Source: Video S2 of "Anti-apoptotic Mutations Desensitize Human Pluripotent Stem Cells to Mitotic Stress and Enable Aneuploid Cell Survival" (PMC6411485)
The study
The authors film division in cultured human pluripotent stem cells, disturb it with drugs, and test how the cells respond and how genes that control cell death affect that response.

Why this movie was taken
It is part of the basic description of division in untreated, karyotypically normal human embryonic stem cells of the ESI-035 line. The cells carry histone H2B-mCherry (red), which labels chromatin, so nuclei and condensed chromosomes are visible; cell outlines, spindle and cytoplasm are not labelled. It is a single-panel widefield fluorescence time-lapse, taken on a Nikon TiE inverted microscope with a 100x oil objective and sCMOS camera. There are 121 frames of 260 by 260 pixels. No clock or scale bar is seen in the two frames checked, and the frame interval and pixel size are not stated in the text available.

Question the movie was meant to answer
How do the chromosomes behave as a cell goes through division under routine culture conditions, and how long do the stages last?

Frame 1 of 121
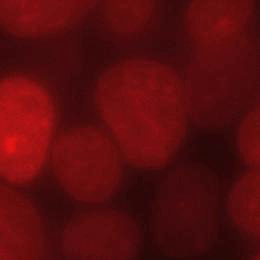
These are human embryonic stem cells growing as a tightly packed epithelial-like colony, and every nucleus in view is in interphase. Histone H2B-mCherry is built into nucleosomes, so it reports where DNA lies and how compactly it is packed; the membranes, spindles and cytoplasm that fill the dark gaps between nuclei are unlabelled. Human pluripotent cells are known to cycle quickly, with a short G1. At mitotic entry, CDK1–cyclin B and condensins compact the chromatin, the nuclear envelope breaks down, and spindle microtubules capture kinetochores. The spindle checkpoint delays anaphase until the chromosomes are attached. The movie follows these steps in untreated cells, giving the normal timing against which drug-disturbed divisions can be judged.

For now, the chromatin is spread through smooth, rounded nuclei, with no separate chromosomes, metaphase plate or paired daughter masses. The large central nucleus has faint internal texture; its size would fit replicated DNA in G2, so it is a plausible candidate to divide, but one frame cannot show that. The nucleus at its left is much brighter and has one compact focus, probably dense heterochromatin. Its overall brightness more likely reflects higher H2B-mCherry expression than condensation, since the nucleus is still full-sized, while dimmer, blurred neighbours may partly lie outside the focal plane.

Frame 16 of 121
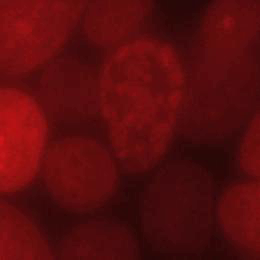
The central cell has entered prophase: it is compacting its replicated DNA into chromosomes inside a nucleus that still appears closed. Its chromatin was nearly smooth through about frame 6, turned finely granular around frames 9 to 13, and by frame 16 has gathered into coarse clumps and short threads, many lining the nuclear rim. This supports the earlier guess that this nucleus was in G2. Neighbouring nuclei stay smooth, so a focus shift alone is an unlikely cause, and the cells are not dividing in synchrony.

Underneath, rising cyclin B–CDK1 activity probably drives condensin II, which is known to work inside the nucleus before envelope breakdown, to fold chromatin into loops. The rim pattern fits chromatin still tethered to the lamina; the dark spaces are probably cleared nucleoplasm and nucleoli. The smooth oval boundary suggests the envelope has not yet broken down, although H2B shows this only indirectly.

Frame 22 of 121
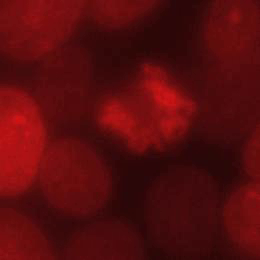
The dividing cell has passed from prophase into prometaphase: its nuclear envelope has probably broken down, and the chromosomes are now being gathered by the forming spindle. Through frame 18 the thickening chromatin threads still lined a smooth oval rim. By frame 19 that outline was gone and the chromosomes had drawn into a ragged tangle, so breakdown probably fell within that one interval, much faster than the preceding condensation.

From frame 20 the chromosomes form a brighter, open horseshoe around a chromatin-poor centre, which is tighter by frame 22. In other human cells, early prometaphase chromosomes form a ring around the nascent spindle, with arms pushed outward by microtubules and chromokinesins. The hollow here is probably that spindle, seen obliquely. Condensin I, gaining access after breakdown, would add to compaction. The two brightest masses remain joined at one side and no plate preceded them, so this is not anaphase. One outlying chromosome segment is drawn inward between frames 20 and 22, consistent with congression beginning.

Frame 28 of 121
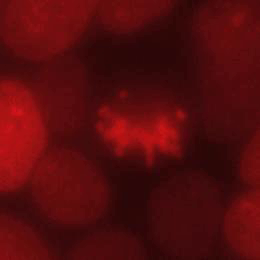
The dividing cell is in late prometaphase, congressing its chromosomes onto a metaphase plate that is still ragged. The open horseshoe filled in and flattened quickly, becoming a shallow crescent by frames 24–25. It then narrowed more slowly into a band seen roughly edge-on by frame 28, so the spindle axis probably runs across that band. This supports the earlier reading of the hollow as the nascent spindle.

Sister kinetochores are probably becoming attached to opposite poles, with Aurora B destabilising faulty attachments. Chromosome arms project from one face of the band, as expected if kinetochores align while long arms trail behind.

Alignment is incomplete: a small chromatin body sits apart on the other face in frames 25, 26 and 28, and probably left focus in 27. It may be a chromosome near one pole, which in other human cells CENP-E carries to the plate. If its kinetochores are unattached, Mad2-dependent checkpoint signalling would restrain APC/C–Cdc20 and hold off anaphase; no chromatids have separated.

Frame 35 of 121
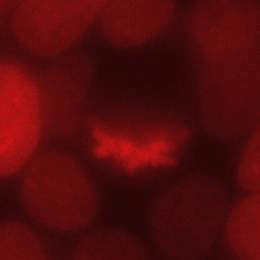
The dividing cell has reached metaphase or very nearly so: most chromosomes now share one plate, with sister chromatids still together. The separate chromatin body is not distinct at frame 29; a faint speck still lies off the plate at frame 30, and none is seen from 31 on, so the last chromosome has probably joined, though it could lie out of focus. Knobs at the plate's edges were drawn in mostly by frames 31–33, leaving a compact band. One arm-like projection on the opposite face has shortened, and a faint extension remains at one end, so alignment may not be complete.

The band tilts one way at frame 30, the other at 31–33, then back by 34, suggesting that the whole spindle is rocking. In other human cells, cortical dynein pulling on astral microtubules produces such motion. Between frames 34 and 35 the plate also jumps broadside, by about a quarter of its thickness, while neighbouring nuclei stay put. That is a shift along the spindle axis toward one pole, so either the whole spindle or the plate within it has moved. The checkpoint may be close to satisfied, but a single band gives no evidence that separase has cut cohesin.

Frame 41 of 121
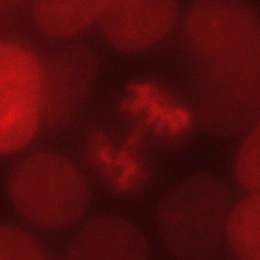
The cell has entered anaphase, with its sister chromatids released and pulled apart. Through frames 36–39 the chromosomes held a single plate, whose edge projections largely drew in as it turned obliquely, so the spindle was still reorienting. By frame 40 the plate had opened into two parallel-edged sets with chromatin threads between them, and by frame 41 two separate masses lay across the last plate's axis. Onset therefore falls between frames 39 and 40, abrupt compared with the long alignment.

This switch implies that the checkpoint was satisfied: APC/C–Cdc20 would mark securin and cyclin B for destruction, freeing separase to cut cohesin. Shortening kinetochore fibres and spindle elongation probably both drive separation, though H2B cannot apportion them.

A faint strand still extends from the lower mass toward its sister. It may be long trailing arms, a lagging chromatid or a bridge of unresolved DNA; its persistence will help distinguish these. The lower mass looks dimmer, probably because it lies partly out of focus, so unequal DNA cannot be inferred.

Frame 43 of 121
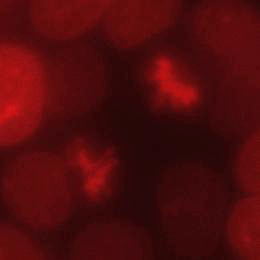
The cell is in late anaphase, carrying its two chromatid sets far apart and clearing the zone between them. The gap between the sets widens by similar steps in frames 42 and 43, leaving their centres nearly twice as far apart as at frame 41. Such sustained travel probably includes anaphase B, in which antiparallel microtubules slide at the midzone while cortical dynein pulls the poles outward.

The connecting strand was stretched into a thin thread with a small bead by frame 42, and was gone from the gap by frame 43. This weakens the case for a persistent bridge and favours long trailing arms or a briefly lagging chromatid drawn in late. However, it could have left focus, and ultrafine DNA bridges, which lack histones, would be invisible here.

The lower set forms a V opening toward its sister, as expected if kinetochores lead and arms trail. The upper set is brighter and denser, probably through compaction, though focus may contribute.

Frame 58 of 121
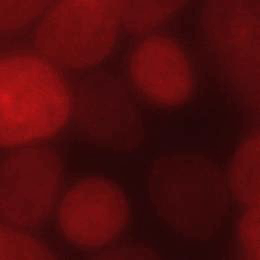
The cell has left mitosis, and its two daughters have rebuilt rounded interphase-like nuclei. The chromatid sets finished most of their separation by about frame 45 and stayed lumpy through frame 48. They then fused into smooth, bean-shaped masses by frame 51, swelled by frame 53 and rounded by frame 55, changing little to frame 58. H2B-mCherry dimmed as each nucleus grew, as expected when the same histones spread through a larger volume.

Underneath, cyclin B loss and phosphatases such as PP2A probably reverse CDK1 phosphorylation. BAF and lamins would then help enclose each set in one envelope, and nuclear import would drive swelling. The bean hollows face away from the sister, probably around each spindle pole. No micronucleus or chromatin bridge is visible, but the cleavage furrow is unlabelled, so cytokinesis is only inferred.

The lower set matched its sister's brightness at frame 45, so focus, rather than unequal compaction, probably explains their earlier difference.

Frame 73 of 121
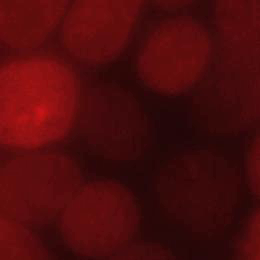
Both daughters are in early interphase, slowly expanding their nuclei as their chromatin continues to loosen. Each nucleus has gained about a third in projected area since frame 58, far slower than the swelling just after mitosis. Their H2B-mCherry signal dims as they grow, while its total in the upper nucleus stays about constant, as expected if the same histones spread through a larger nucleus. Continued nuclear import, lamina growth and cell flattening probably drive this. They are presumably in G1, but H2B cannot show when S phase starts. Still no micronucleus is visible.

The upper nucleus changes from an oval to nearly round by frames 63–65, then to an oval tilted the other way. Its centre moves farther from its sister, probably as the daughters respread and neighbours shift. The bright neighbour remains in interphase, but a compact focus travels across the visible part of it between frames 63 and 70, while the nuclear margin hardly moves. The nucleus is probably rotating, as cytoskeletal forces acting through LINC complexes can cause in other cells, though part of it lies outside the field and the dense chromatin could itself be moving.

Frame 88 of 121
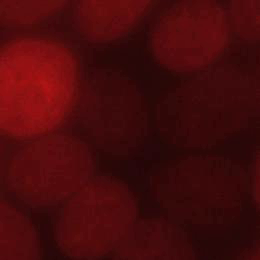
Both daughters remain in interphase and have nearly finished the post-mitotic growth of their nuclei. The upper nucleus keeps about the same projected area and the lower one gains only a little, a further slowing that fits nuclear import and lamina expansion approaching balance. Their smooth chromatin shows no new condensation; whether they have begun S phase remains invisible to H2B.

The colony is rearranging around them. The upper daughter moves farther from its sister and its oval reorients, but adjacent nuclei move the same way, so it is probably carried partly by colony flow or stage drift. A large, dim nucleus moves into the chromatin-free gap below it from frame 78, while the lower daughter turns from round to oval as a neighbour closes in, suggesting tighter packing or nuclear tilting.

The bright neighbour's compact focus stays sharp to about frame 78, then fades and is diffuse by frame 81. The nuclear edge softens too by frame 88, so continued rotation or movement out of focus is likelier than heterochromatin dispersal.

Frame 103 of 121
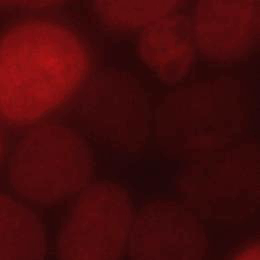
Both daughters probably remain in interphase, while the colony crowds and shifts around them; neither shows the coarse condensation that marked their mother's prophase. The upper daughter can be followed by its steady path outward to frame 103, though it overlaps another nucleus around frame 95, so its identity is less certain afterwards. The lower daughter keeps smooth chromatin and becomes more elongated as its neighbour moves alongside, consistent with packing or tilting.

A small nucleus is distinct beside the upper daughter by frame 98. It probably slid in from another depth: a division within those few frames, with no plate, would be far too fast. By frame 103 its chromatin is clumped and hollowed, its outline lobed. It may be folded, squeezed or beginning apoptotic condensation, to which human pluripotent cells are prone; early prophase is less likely given its small size. Later fragmentation would favour death.

The bright neighbour's dense patch persists, further weakening heterochromatin dispersal, while its nucleus changes from rounded to obliquely tapered.

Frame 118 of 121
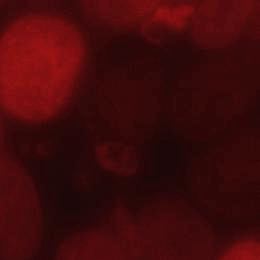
A neighbouring cell is dying, probably by apoptosis. The smooth nucleus beside the lower daughter, round through frame 103, broadens at 104 and collapses by 105 into a blurred, two-part patch. A smaller, brighter mass follows at frames 108–111. It breaks into lobes by 113–115, one rounded fragment drops against the lower nuclei by 117, and a hollow, ring-like body and scattered specks remain by 118. The space the nucleus filled is left dark, so this was most likely the resident cell rather than one arriving from another depth. The sequence fits shrinkage and karyorrhexis, not mitosis. Caspases probably cleave lamins and release the nuclease CAD to cut DNA; human embryonic stem cells are known to be primed for rapid apoptosis (PMC3219675).

The small nucleus beside the upper daughter becomes a hollow ring at frames 110–111 and a bright, irregular clump by 118. Apoptotic chromatin is known to pass through a rim stage (PMC4223357). A mitotic ring is less likely, because this one is only about half as wide as the followed cell's prometaphase figure.

The lower daughter is the smooth nucleus sinking toward the edge, not the fragmenting one. The trigger is unknown: spontaneous death, crowding and light damage are all possible.

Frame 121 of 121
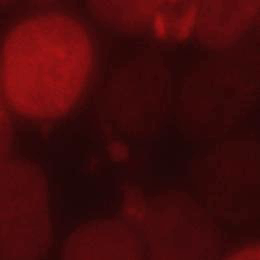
The dying cell beside the lower daughter is still breaking up: its hollow chromatin ring opens into a C by frame 119, shrinks at 120 and is a compact bead by 121. Specks around it shift and change shape from frame to frame, and a bright body is clear against the lower nuclei. This supports karyorrhexis, with remnants probably tumbling in the gaps. Neighbours may be engulfing some, as mouse blastocyst cells do (PMC8085119), but unlabelled membranes hide that.

The small clump beside the upper daughter opens into an arch at frame 120 and two bright bars by 121. They resemble anaphase chromatid sets, but each is only about half as long as the followed cell's sets, and together they cover less than a fifth of the area. Before condensing, this nucleus was no larger than a newborn daughter, too small for a typical G2 cell, and no clear plate came first. Apoptotic chromatin splitting into dense pieces is therefore likelier than a second division, though overlap with a neighbour may hide some of it.

The bright neighbour stays intact in interphase. For the followed division, envelope breakdown to anaphase took about 21 frames, and rounded daughter nuclei about 15 more; the frame interval is not given.

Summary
Human embryonic stem cells package replicated DNA into chromosomes, attach sister chromatids to opposite spindle poles, separate them and rebuild two nuclei. H2B-mCherry shows the chromatin directly; the spindle, envelope and checkpoint are inferred. One central cell does this here. Its chromatin became granular by frames 9–13 and coarsely condensed by 16. The nuclear outline was lost between frames 18 and 19, probably at envelope breakdown. Chromosomes formed a horseshoe around the presumed spindle (20–22), then congressed into a ragged band by 28 and a compact plate by 31–35 that rocked, shifted and turned. Sisters separated between frames 39 and 40, presumably once the checkpoint let APC/C and separase act. They were nearly fully apart by 45, fused into smooth masses by 51–52 and were rounded nuclei by 55. Each nucleus gained about a third in area by frame 73 and grew little more by 88, while the colony rearranged. From frames 104–105, the neighbour beside the lower daughter collapsed and fragmented, probably through apoptosis. A small nucleus beside the upper daughter condensed from about 103 and is probably dying too.

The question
The movie answers the first half clearly for one cell: the chromosomes condense, align, separate as two sets and decondense without a visible micronucleus or lasting bridge (frames 9–58). It answers duration only in frames. Visible condensation to outline loss took roughly 6–10 frames, outline loss to anaphase about 21, and anaphase onset to rounded nuclei about 15. Split by stage, prometaphase took about 12 frames, metaphase about 9 and sister separation about 5. The study's averages over 73 cells are 14.9 ± 4.5, 9.8 ± 8.1 and 4.3 ± 1.2 min, so an interval near one minute per frame would fit, but that is a guess from matching averages. The companion Video S1 cell took nearly twice as many frames from outline loss to anaphase, mostly waiting as a plate, so if the intervals match, timing varies widely between cells. Overall the answer is partial: the interval is unstated, one division gives no spread, and cytokinesis is unlabelled.

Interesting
Death beside the lower daughter (frames 104–121). This neighbour was followed as a smooth interphase nucleus until it collapsed within a frame or two, and its place was left dark, so apoptosis is likely; the cause is open. It could reflect these cells' low death threshold, crowding or light damage. Test with caspase reporters, a membrane label, BAX loss and varied light dose.

A mimic of division. The small nucleus beside the upper daughter clumps by frame 103, forms a ring at 110–111, a clump at 118 and two bars at 121. The order resembles mitosis, but the ring and bars are about half the size of the followed cell's figures and the nucleus was as small as a newborn daughter's, so I favour apoptotic condensation with moderate confidence. Longer z-stack imaging with tubulin and caspase reporters would decide.

A transient chromatin strand in anaphase. It linked the sets at frames 40–42, had a bead at 42 and was gone by 43, three frames after onset. In Video S1 trailing arms also cleared the gap about three frames after the sisters began to part, which favours long arms, though a lagging chromatid or briefly entangled DNA remains possible; moderate confidence that it resolved, low confidence in its cause. Test with kinetochore labels, fast z-stacks and staining for PICH, which marks ultrafine bridges.

